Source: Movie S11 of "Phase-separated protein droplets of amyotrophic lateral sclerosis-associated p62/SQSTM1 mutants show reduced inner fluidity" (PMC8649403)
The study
P62 is an autophagy adaptor that gathers with ubiquitinated proteins into cytoplasmic bodies, which the authors call droplets. They express wild-type p62 or p62 carrying single missense mutations linked to ALS, frontotemporal degeneration or Paget's disease of bone in cultured cells, and compare binding partners, turnover and the physical behaviour of the droplets.

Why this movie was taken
It is the wild-type example in a fluorescence recovery after photobleaching (FRAP) series; S12-S20 show mutants. Huh-1 cells (human liver cancer line) were transfected with GFP-p62 about 24 h earlier. The single grey channel is GFP, marking p62. In the series, the central portion of a droplet about 1.5-2 µm across was bleached with a 488 nm laser. One panel, close-up of one droplet. The printed clock runs from 0 to 20 min; the frame interval is not stated, and whether 0 min is just before the bleach is not stated. Scale bar 1 µm.

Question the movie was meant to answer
What happens to the GFP-p62 signal inside a wild-type droplet after part of it is bleached, and over what time?

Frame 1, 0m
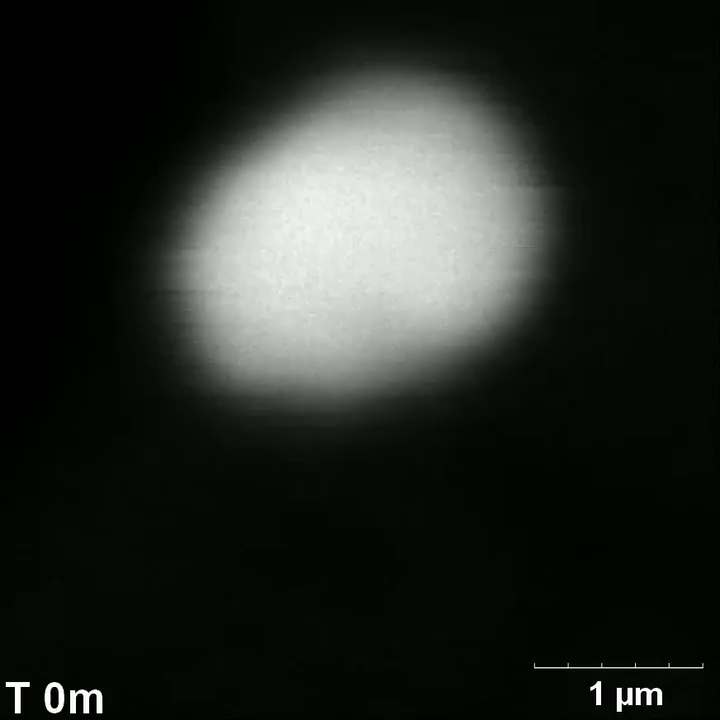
GFP-p62 has gathered here into a single cytoplasmic body, a condensate that holds p62 far more densely than the surrounding cytoplasm, which is almost dark at this display setting. From other work, p62 chains itself head to tail through its PB1 domain, while its UBA domain grips ubiquitin chains. Many weak, repeated contacts of this kind draw p62 and ubiquitinated proteins together into a droplet. p62 also carries motifs for LC3 and KEAP1, so the droplet works both as autophagy cargo and as a hub for stress signalling.

Bleaching destroys GFP fluorescence without removing the protein, so any later return of signal must come mainly from unbleached p62 moving in. That could be p62 from the rest of the droplet, which would report internal mixing, or p62 from the cytoplasm, which would report exchange across the boundary. If the p62 network were locked, the bleached zone would stay dark.

At 0 min the droplet appears intact: p62 fills it almost evenly, with no dark centre, so this is probably the pre-bleach state. It measures roughly 2 µm across and is rounded but slightly oblong, with a shallow dent on one side. The rounding fits a liquid-like body, but shape alone cannot show whether its molecules move.

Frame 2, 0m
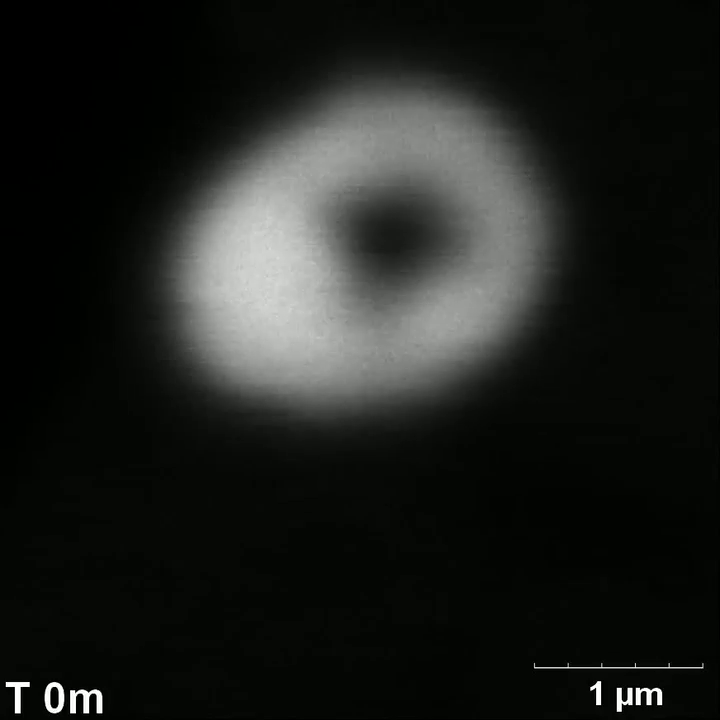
The laser has now switched off GFP on most of the p62 in one part of the droplet, confirming that the earlier frame was pre-bleach. The p62 itself is presumably still there, held in the same network but no longer fluorescent: the droplet keeps nearly the same size and outline around a dark zone roughly 0.6-0.7 µm across at half depth, so this is unlikely to be a real cavity.

The p62 surrounding this zone has also dimmed, while the lobe farthest from it stays brightest. Stray laser light around the target probably explains most of that gradient, though some bleached and unbleached p62 could already have traded places during the bleach.

The core keeps only about a fifth of the neighbouring rim's brightness, yet it is still brighter than the cytoplasm. That remainder may be p62 that escaped the bleach, glow from above and below the focal plane, or the first molecules to move in. p62 did not mix fast enough to erase the hole before this image; with the clock still at 0 min, that excludes only very rapid mixing. The unbleached rim and far lobe now form a nearby reservoir of fluorescent p62 that could refill the core.

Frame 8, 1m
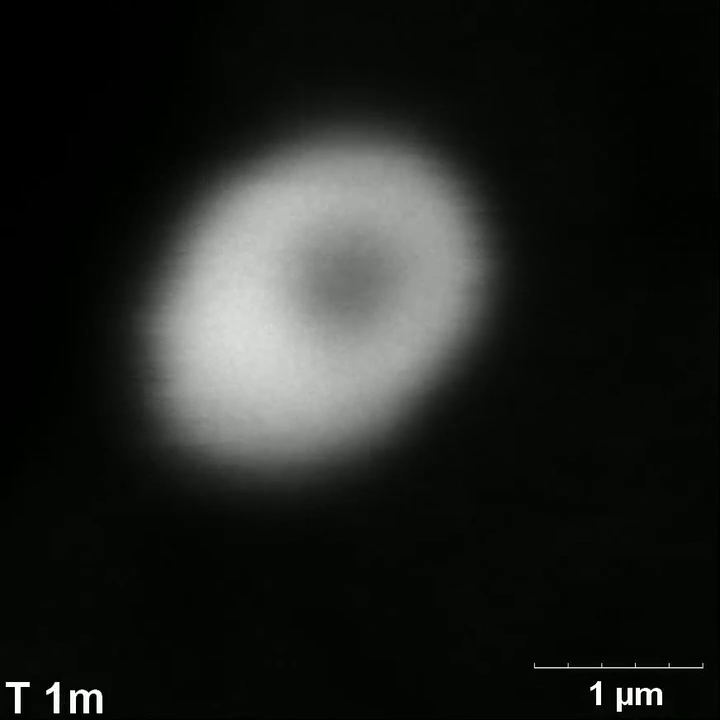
Fluorescent p62 is moving into the bleached core, so the wild-type network is not locked. Within about a minute the core rises from a fifth to about two-thirds of the rim's brightness, with the largest gain first: it reaches nearly half the rim's level in the first 20 s. The hole also becomes shallower and its edge blurs, as expected if bleached and unbleached p62 trade places by diffusion.

The surrounding droplet is the likeliest main source, given how little p62 shows in the cytoplasm. The droplet's total signal also grows by nearly a tenth, which in-plane mixing cannot do and which no change in edge sharpness explains, so p62 from above or below the focal plane, some GFP reverting from a dark state, or a little cytoplasmic p62 may contribute. Refilling a zone this small would take a freely diffusing protein well under a second, so p62 is probably held back by repeated binding and release at its PB1 and ubiquitin contacts.

Mixing is incomplete: the far lobe remains brightest. The droplet also drifts about 0.4 µm and its outline changes, fitting a deformable body, although rotation could look similar.

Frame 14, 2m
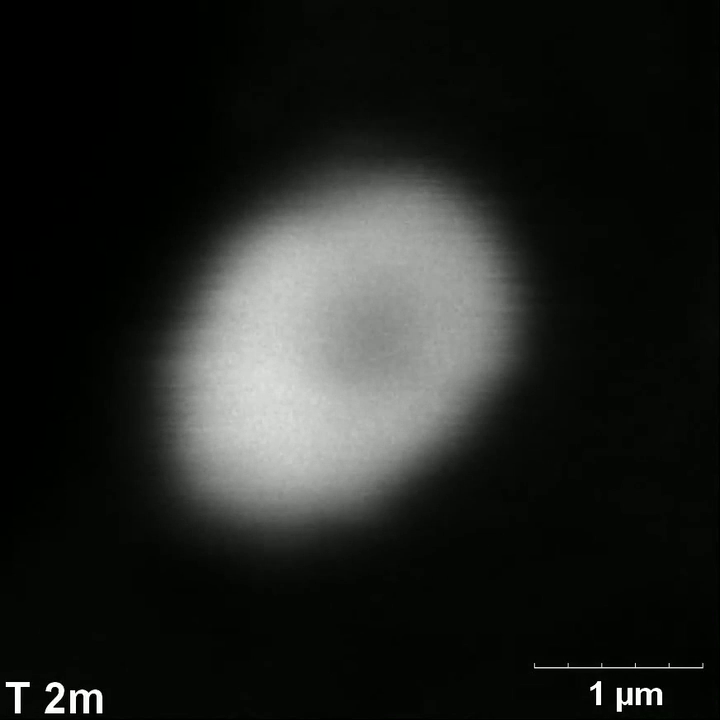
P62 keeps exchanging between the bleached core and its surroundings. Over about a minute the core climbs from roughly two-thirds of the neighbouring rim's brightness to more than four-fifths, leaving a shallow, blurred dip. The gain is slower than in the first minute, as expected when diffusion flattens the difference that drives it. This later rise also weakens GFP dark-state reversal as an explanation, since that usually takes seconds.

The far lobe is still clearly brightest, so p62 has evened out over the small hole sooner than across the whole droplet. Diffusion time grows with the square of distance, so one slow mobility, probably near 0.001 µm²/s, could explain both. A less mobile fraction of p62 could also preserve the gradient, and only a later plateau would separate the two.

The hole and lobe shift together and keep their relative positions, so the droplet probably moved as a unit, with little in-plane rotation.

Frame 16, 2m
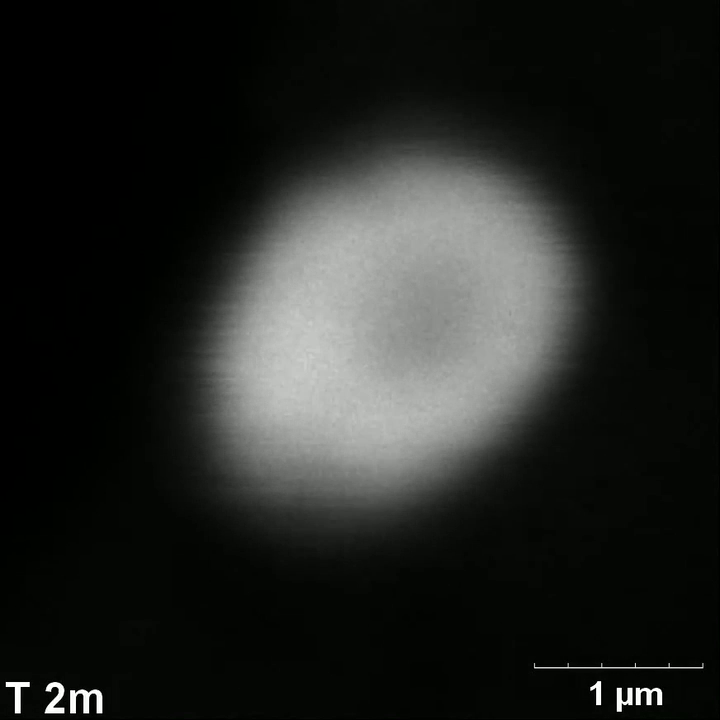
The droplet has probably tilted or slipped slightly out of focus, so this 20 s interval says little new about p62 exchange. The core gains almost no brightness while the far lobe dims, taking the core from about two-thirds of the lobe's brightness to nearly three-quarters. Taken alone, that would suggest fluorescent p62 leaving the lobe as bleached p62 spreads into it, and uniform bleaching by the imaging light would dim both in proportion.

The whole outline changes with it, however. The edge softens, most obviously at the lobe's outer end, the body covers slightly more area, and its total signal does not fall. The same p62 therefore appears spread over a blurrer image, which explains most of the lobe's loss without real movement out of it. Some exchange is surely continuing, since the dip around the core keeps growing softer relative to the rim, but this is weaker evidence for long-range mixing than the earlier refilling of the core.

The droplet also moves about a third of a micrometre yet stays one oval body, so the condensate is carried along without visibly breaking up.

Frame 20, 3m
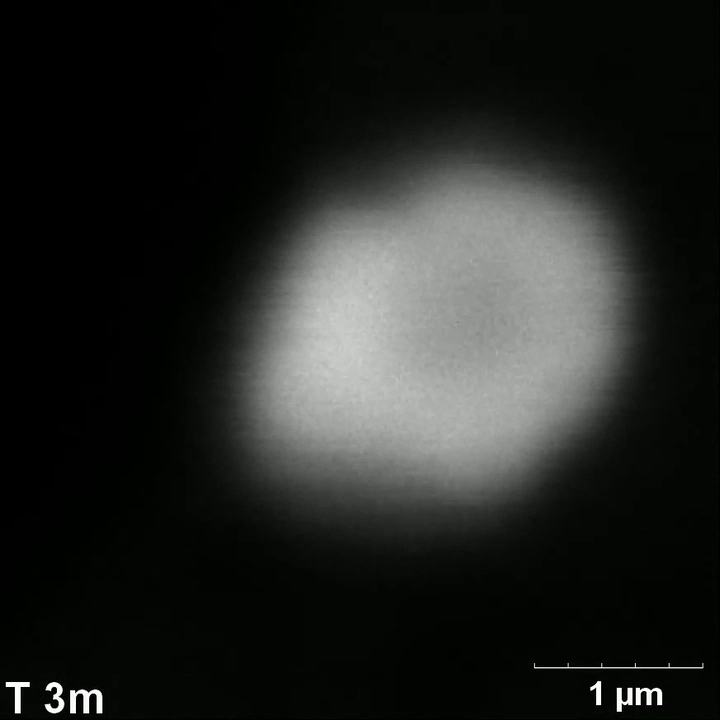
Wild-type p62 has almost evened out between the bleached core and the rim around it. The core now reaches about nine-tenths of the neighbouring rim's brightness, leaving only a faint, edgeless dip. The core gains a little while the rim dims slightly, as expected when both share a limited pool of fluorescent p62, though imaging bleach or the droplet's still-soft focus could add to the dimming.

The lobe has not kept dimming: it holds its brightness and is clearly brightest, so p62 has not yet evened out over the droplet's full length. The step in brightness now lines up with a dent in the outline. The lobe may therefore be a partly merged second body, with a narrow or more tightly bound junction slowing p62 exchange. It could equally be thicker, or simply farther from the bleach. The returning dent also fits tilting or slow deformation of the drifting droplet.

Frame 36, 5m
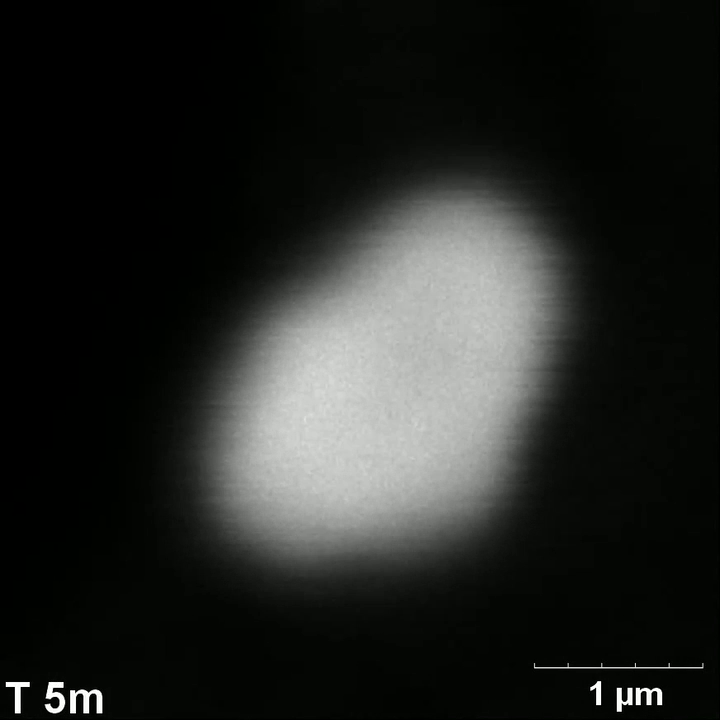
Wild-type p62 has now almost erased the boundary of the bleached zone. Between 3 and 5 min the core's dip fades gradually into the surrounding body until only a trace remains, so most p62 near the bleach appears able to exchange, with no large locked patch. The slow finish fits diffusion running down as the local difference disappears.

The lobe stays brighter through most of this interval. Then, within the 5 min mark, the whole body brightens, the step to the lobe nearly vanishes, and the droplet looks longer and narrower with a shallow waist. Mixing alone would dim the lobe as the body gained signal, yet the lobe does not dim. The droplet therefore probably tilted or rolled, placing a different, less bleached slice in focus, although real stretching could contribute to the new shape. This last jump should not be counted as recovery, and it leaves the idea of a tight junction at the lobe untested.

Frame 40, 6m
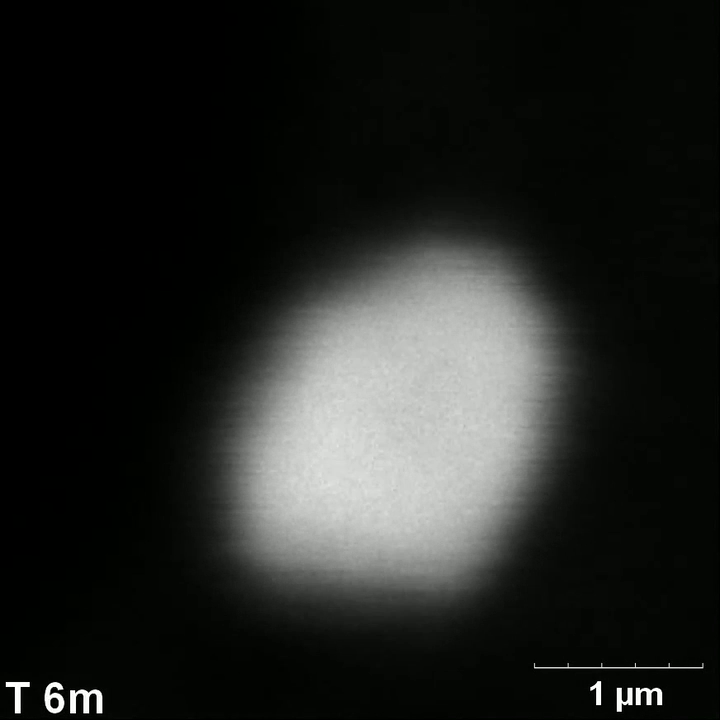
Wild-type p62 now lies almost evenly through the droplet. The bleached core survives only as a very faint, edgeless patch in the half away from the slightly brighter end, so what remains is mostly a gentle gradient between the two. The near-evenness that appeared abruptly at 5 min has lasted, so it was not a momentary flicker, but its sudden onset still makes a change of focal slice a better explanation than exchange alone.

The droplet meanwhile becomes more compact, shortening from roughly 2.5 to 2.2 µm and broadening slightly, while its shallow waist nearly disappears. A liquid-like p62 network could do this as surface tension pulls an elongated body toward a sphere, with PB1 and ubiquitin contacts breaking and re-forming. Tilting during its continued drift could produce the same outline, and the flattened, angular edge opposite the waist argues against simple rounding. If the droplet had just tilted back, however, the earlier brightness step should have returned. It has not, so some real mixing with the lobe is likely.

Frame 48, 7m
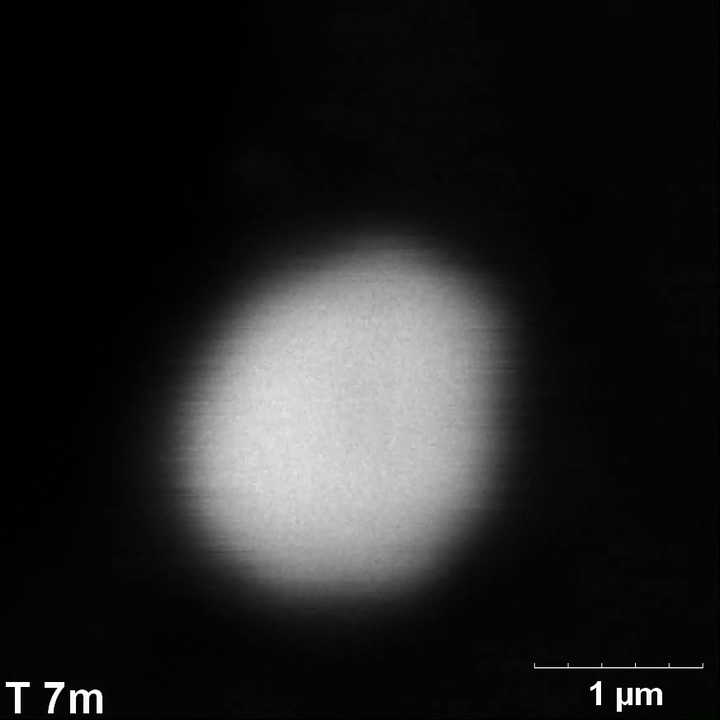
Wild-type p62 keeps its droplet fluid enough, it seems, to relax toward a rounder shape. The angular corner and flattened edge soften first, and within about a minute the shallow waist is nearly gone, leaving a slightly oblong body of roughly 2.2 by 1.9 µm. This weakens my earlier objection to surface-tension rounding. If p62 contacts break and re-form, the network can flow into a shape with less surface, but a drifting, tilting oval could also look rounder in one plane.

Inside, exchange is close to its end. The very faint dip lingers off centre early in the interval and then blurs into a gentle gradient. The side that has stayed slightly brighter still does, and it keeps its place in the droplet, so the body has not turned far in the plane of view. With such small differences left, little net p62 movement is expected even if molecules keep swapping. Evenness alone does not measure the mobile fraction, because bleached p62 also spreads out and the focal slice has probably changed.

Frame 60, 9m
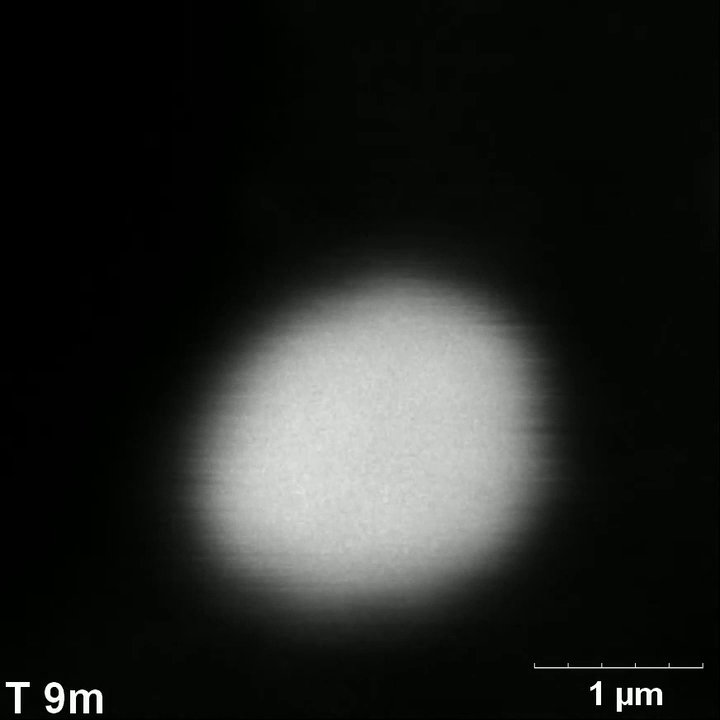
The wild-type p62 droplet changes shape reversibly while its interior stays almost even. During the 8 min mark it becomes narrower and egg-shaped, with one end tapered and one side flattened, briefly even slightly dented. By 9 min it is a broad, rounded oval about 2 µm across again, and has drifted roughly a quarter of a micrometre. Surface tension alone would not make a rounded body taper again, so the rounding I described at 7 min was not a simple one-way relaxation. The droplet is probably tilting in the focal plane, or being pressed and released by moving cytoplasm and neighbouring organelles. A soft p62 network could yield and recover in this way, but a rolling, stiffer body would look similar.

Inside, no bleached core can be made out, and the slight excess of fluorescent p62 on one side fades further. That persists across these changing views, which makes real mixing more convincing than one lucky focal slice. Any continuing p62 exchange is now nearly invisible, because bleached and fluorescent molecules are almost evenly mixed.

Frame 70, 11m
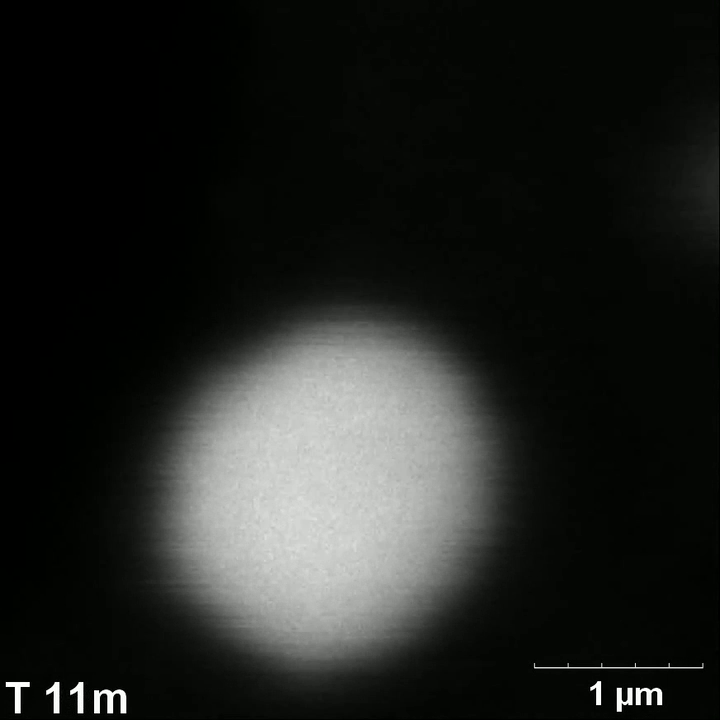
The wild-type p62 droplet keeps an almost even interior, so net recovery has essentially run its course. Its brightness hardly changes over two minutes, and the slight excess of fluorescent p62 persists on the same side. p62 may still be swapping places, but with the bleached and fluorescent molecules nearly mixed, this would hardly show.

The outline changes more: around 10 min one side pushes out into a blunt corner beside a flattened flank, then by 11 min both soften into a rounded oval about 2 µm across. Repeated distortion and rounding would suit a soft p62 network pressed by its surroundings and pulled back by surface tension, though tilting remains possible. The body also drifts about 0.4 µm, mostly late.

A second, faint p62 signal flickers in about 1.5 µm away and is clearer at 11 min. It is probably another p62 body moving closer or into focus; the two are not touching, so nothing here shows fusion or p62 transfer between them.

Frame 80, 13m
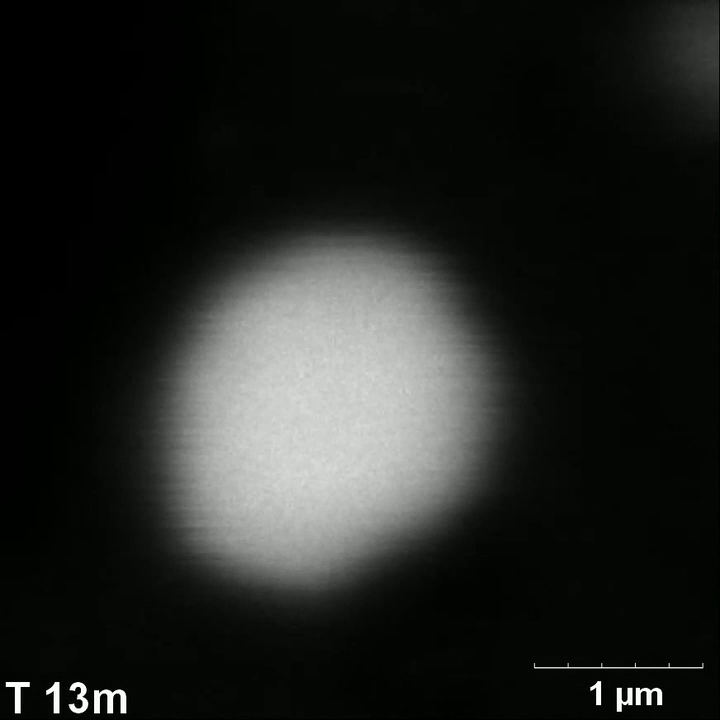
The wild-type p62 droplet stays almost evenly filled while its outline deforms again, so exchange has left no detectable bleached core. The slight excess of fluorescent p62 on one side is now barely detectable, and overall brightness hardly changes, which suggests little further net recovery.

The droplet remains a smooth oval until about 12 min. Then one flank flattens and, by 13 min, sinks into a shallow dent, just as the body makes most of its roughly 0.4 µm drift. An unlabelled organelle or cytoskeletal bundle may be pressing on a soft p62 network, but the droplet could also be tilting and bringing a fixed notch into view. Relative to the side that has stayed slightly brighter, this dent lies on the opposite flank from the one at 3 min, so it is probably a different hollow, and no brightness step lines up with it.

The neighbouring p62 body drifts in a similar direction but earlier and farther, so whole-field movement alone cannot explain both. It is still separate, and the gap is not closing.

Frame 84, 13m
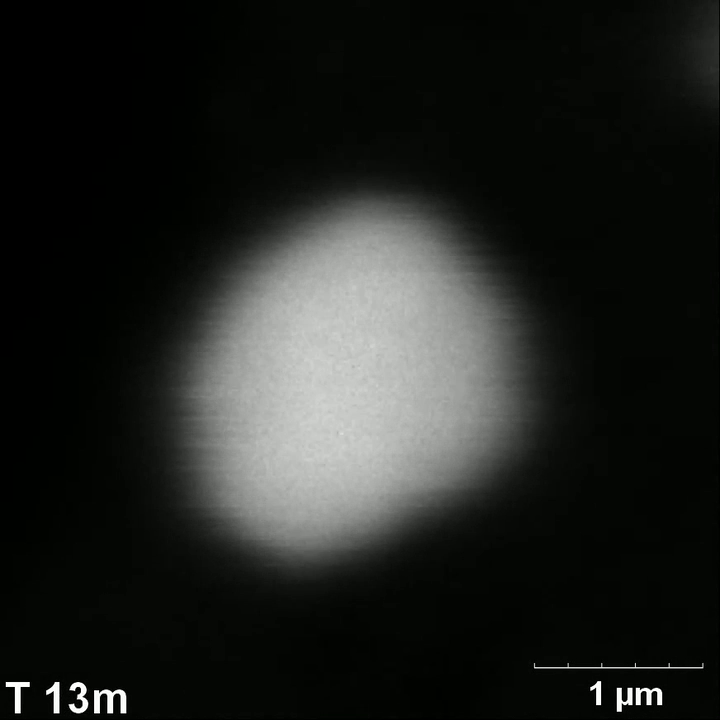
The wild-type p62 droplet is being reshaped or turned as it is carried through the cytoplasm, while its p62 stays well mixed. Within one clock minute it moves about a quarter of a micrometre. Its free end narrows, passing through a brief small notch on one shoulder, so a rounded body becomes egg-shaped.

The older dent travels with the droplet and broadens. A stationary obstacle would be left behind, so this favours a notch belonging to the droplet, or something attached to it or moving with it. The flank beside the dent dims and its edges soften, which suits a tilt that brings a thinner part into focus, although a soft p62 network could also be deforming.

The slight overall dimming is more likely focus or imaging bleach than loss of p62, and no bleached core reappears. The neighbouring p62 body fades and slips farther toward the edge of view at the same time, so cytoplasmic flow or whole-field drift may contribute to both movements.

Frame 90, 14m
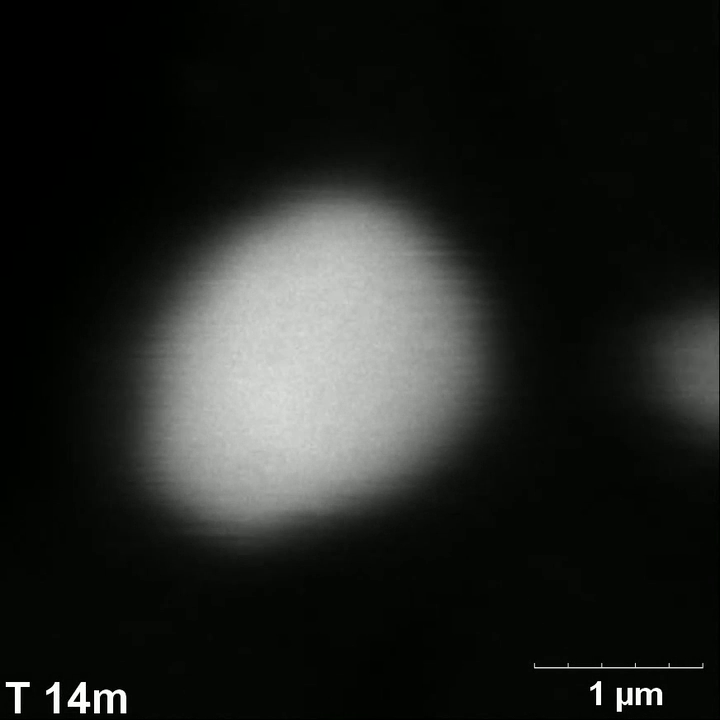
The wild-type p62 droplet partly loses its dent while its p62 stays well mixed. The dented flank fills out into a nearly straight edge, leaving a rounded oval. A soft p62 network relaxing once a load is released could do this. So could tilting, which remains plausible because the dim flank beside the dent also regains some signal. The small rise in overall brightness favours focus over imaging bleach for the earlier dimming. No bleached core reappears, and one side remains only faintly brighter.

The droplet moves about a quarter of a micrometre, mostly late. Meanwhile the neighbouring p62 signal fades at its old position, shows faintly more than 1 µm along 20 s later, and by the end lies level with the droplet and much brighter, nearly 2 µm from where it began. That sequence suits one body carried quickly past by cytoplasmic flow or transport, partly out of view, although a second body entering focus could look the same. Either way, shared drift alone cannot explain so large a difference. It now lies roughly 1 µm from the droplet's edge, so the gap has narrowed, but they do not touch.

